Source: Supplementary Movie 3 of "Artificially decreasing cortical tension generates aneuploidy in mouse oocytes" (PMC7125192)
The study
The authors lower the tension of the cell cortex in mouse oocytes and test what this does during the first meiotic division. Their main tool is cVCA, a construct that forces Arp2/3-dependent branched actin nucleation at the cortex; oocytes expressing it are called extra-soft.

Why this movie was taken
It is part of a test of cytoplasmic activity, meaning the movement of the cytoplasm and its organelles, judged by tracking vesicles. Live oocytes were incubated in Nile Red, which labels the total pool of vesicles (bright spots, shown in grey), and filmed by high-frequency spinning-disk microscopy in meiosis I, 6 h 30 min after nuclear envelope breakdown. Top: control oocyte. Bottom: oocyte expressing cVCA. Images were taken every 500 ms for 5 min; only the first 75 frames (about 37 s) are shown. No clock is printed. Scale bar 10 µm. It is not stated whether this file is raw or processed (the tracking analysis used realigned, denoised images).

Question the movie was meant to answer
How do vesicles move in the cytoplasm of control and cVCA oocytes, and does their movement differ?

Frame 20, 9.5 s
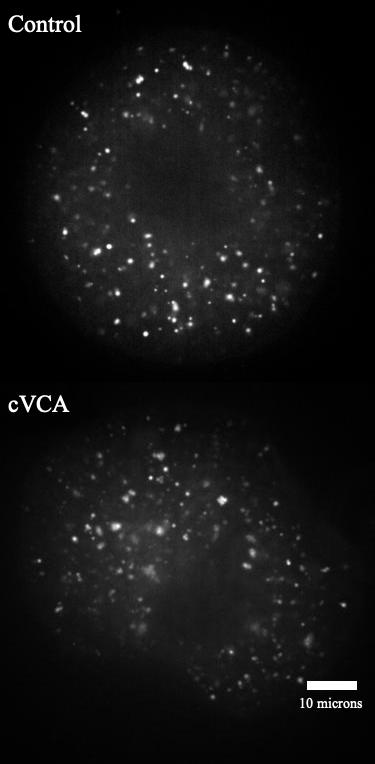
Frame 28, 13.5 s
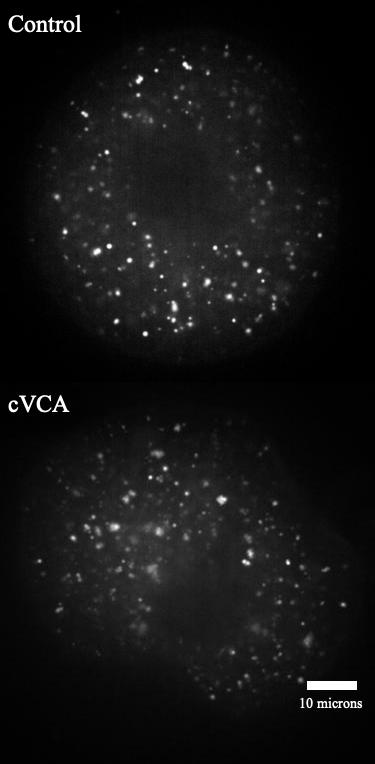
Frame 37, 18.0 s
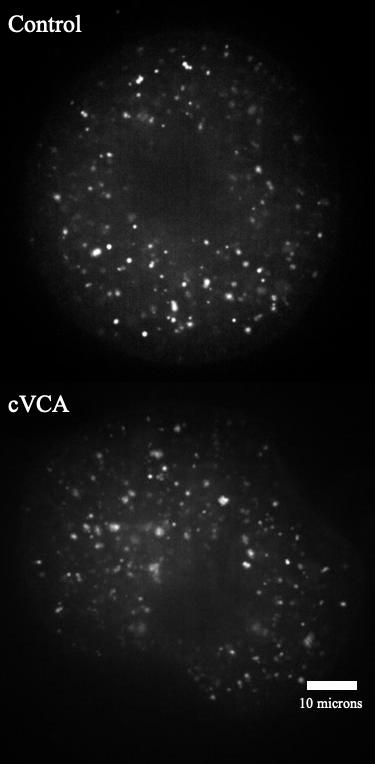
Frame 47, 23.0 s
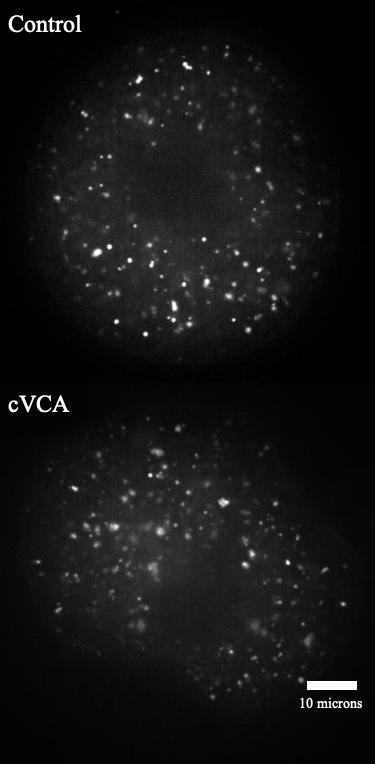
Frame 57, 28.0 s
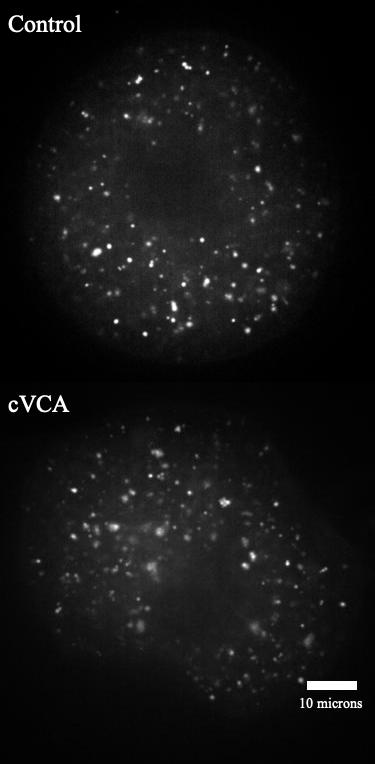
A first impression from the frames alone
A few vesicles move again and again while their neighbours never run. Seen: one control vesicle runs, holds, steps at 15-19.5 s, steps again at 31.5-33 s, then creeps back. One cVCA vesicle runs, holds about 7 s, and runs again. Most other vesicles stay within about half a micron throughout. Inference: if all vesicles shared the same chance of being pulled, repeat movers should be rare, so a small subset may carry engaged motors or sit on a track. Nile Red labels many lipid compartments, so the movers could be a distinct class, such as endosomal or Rab11a vesicles, among passive lipid droplets. An average over all vesicles would then mix two populations and could hide or mimic an effect of cVCA.

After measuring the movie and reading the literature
Repeat-moving vesicles are real but few
In one normal and one softened mouse egg, three vesicles (two in the normal egg, one in the softened egg) visibly moved, stopped and moved again, but there are too few to show that they are a special class, and most vesicles that ran did so only once.

First, what could not be tested. There is no label for vesicle class, actin, microtubules or motors, and only 37 s of a 5-min recording. Identity and cause are therefore open.

The movements themselves are there. In the control oocyte two vesicles run, pause and run; the named one also steps about a micron after a ten-second hold. In the cVCA oocyte the named vesicle runs, holds seven seconds, moves off in a new direction and is gone by frame 47. Drift does not explain them.

Whether they form a class is not shown. Two of 13 control movers and one of 19 cVCA movers repeat, against 0.55 and 1.1 expected if all vesicles share one rate. The cVCA repeater counted is another vesicle, in a blurred clump; the named one loses its second run to filtering and would make it two. If only one vesicle in twenty could run, about five or six repeaters should have appeared. That strict version is disfavoured, while a broad mixture is not. Against my reading, a stricter cut gives a nominal control excess (p=0.012), and Movie 2's cVCA oocyte has two repeaters against 0.22 expected (p=0.015), unchecked by eye; its control does not (1 against 0.47). Each vesicle also keeps its own level of motion through the movie in 4 of 4 oocytes (partial correlations 0.29-0.47). Size, tethering, surroundings or class could each do that.

Position matters for baseline motion: vesicles closer to the vesicle-poor zone, where the spindle presumably lies, move more in 4 of 4 oocytes (rho -0.34 to -0.55). In one of the four, the Movie 3 cVCA oocyte, the trend vanishes once running vesicles are removed. Actual runs are concentrated there in only that one oocyte (9 of 32 against 6 of 130 with a blurred clump excluded), and not significantly in the other three. Runs near the zone are not reliably inward (10 of 21). Location does not explain the control repeaters.

The paper plots one averaged MSD curve per condition (Fig. S3E and legend). In these two oocytes five percent of tracks carry 68% and 44% of the ten-second MSD, so averaging does hide differences between vesicles. It does not demonstrably hide a cVCA effect: the median difference reverses in Movie 2.

Run-pause-run motion, with a faster Rab11a-linked subset, is known for mouse oocyte cortical granules (PMC5187413). What remains new is modest: three clear examples in the Nile Red pool and a mobility gradient worth testing in more oocytes.

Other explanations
1. A distinct mobile class (first reader's inference). In strict form, all runs from 5% of tracks, 4.6 and 5.9 repeaters are expected against 2 and 1 seen (P=0.0055, <0.001). At 10%, P=0.15 and <0.001. At 20%, control fits (P=0.62) and cVCA fits poorly (P=0.013). At 50% both fit. Strict small class about 10%; broader mixture about 30%, overlapping with the explanation kept. Run-capable and brighter or dimmer do not go together (p=0.96, 0.84). Vesicles leaving focus and a 37-s window undercount repeats, so the test leans against this rival.

2. One trip with a short pause counted twice: fits the first two bouts of both control repeaters (same direction, 2.5-3.5 s between). Does not fit the control step after about 10 s or the cVCA second move, which turns.

3. Lasting differences in size, tethering or local crowding: compatible with the split-half correlations in 4 of 4 oocytes; cannot be separated from identity here.

4. Artefact. About 5% for the named vesicles (checked by eye). More likely for some other bouts: the cVCA clump near (y570, x150) in Movie 3 and unchecked Movie 2 tracks. Oocyte rotation would raise mobility away from the centre, the opposite of what is seen. The distance trend survives noise subtraction in 4 of 4 (rho -0.50, -0.25; -0.32, -0.31), but image noise also differs with distance (jitter rho -0.29, -0.39).

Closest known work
Nearest, opened: PMC5187413, cortical granules in mouse oocytes. Same: brief directed runs (<10 s) between periods of undirected, actin-bound motion, and a faster, farther-moving subset riding on Rab11a vesicles. Differs: Rab27a label and motion toward the cortex. Left as new: only that vesicles in the Nile Red pool at this stage show run-hold-run too (3 clear vesicles in 2 oocytes), without identity or mechanism.

Also opened: PMC7054987, vesicle activity graded by position in prophase I, highest at the cortex; here baseline mobility is highest near the vesicle-poor zone (4 of 4 oocytes), in meiosis I and with a different label, so the two may not conflict. PMC6959240, FMN2-dependent actin from ER-like vesicles around the meiosis I spindle; no single-vesicle runs in the passages read. PMC12937800, pauses between runs as motor-engaged states in other cells.

Abstract only: PMC5688094, Drosophila oocytes, mixed directed and diffusive motion. Not opened: reference 15 of the source paper.

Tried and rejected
Strict 5% mover class (disfavoured in both Movie 3 oocytes). Early running predicting late running (only at 0.8 µm in control, from one vesicle). Brightness difference of movers (none). Location as the cause of the repeaters (does not account for them in control). Rim enrichment of runs as a general rule (1 of 4 oocytes). Inward runs as a rule (10 of 21). Hidden cVCA effect (reverses in Movie 2). The control-vesicle printout in a check followed a wrong track and is not used. A check stopped on a script error before the Movie 2 cVCA counts at 0.6 and 0.8 µm; its Movie 3 part was rerun in a check.

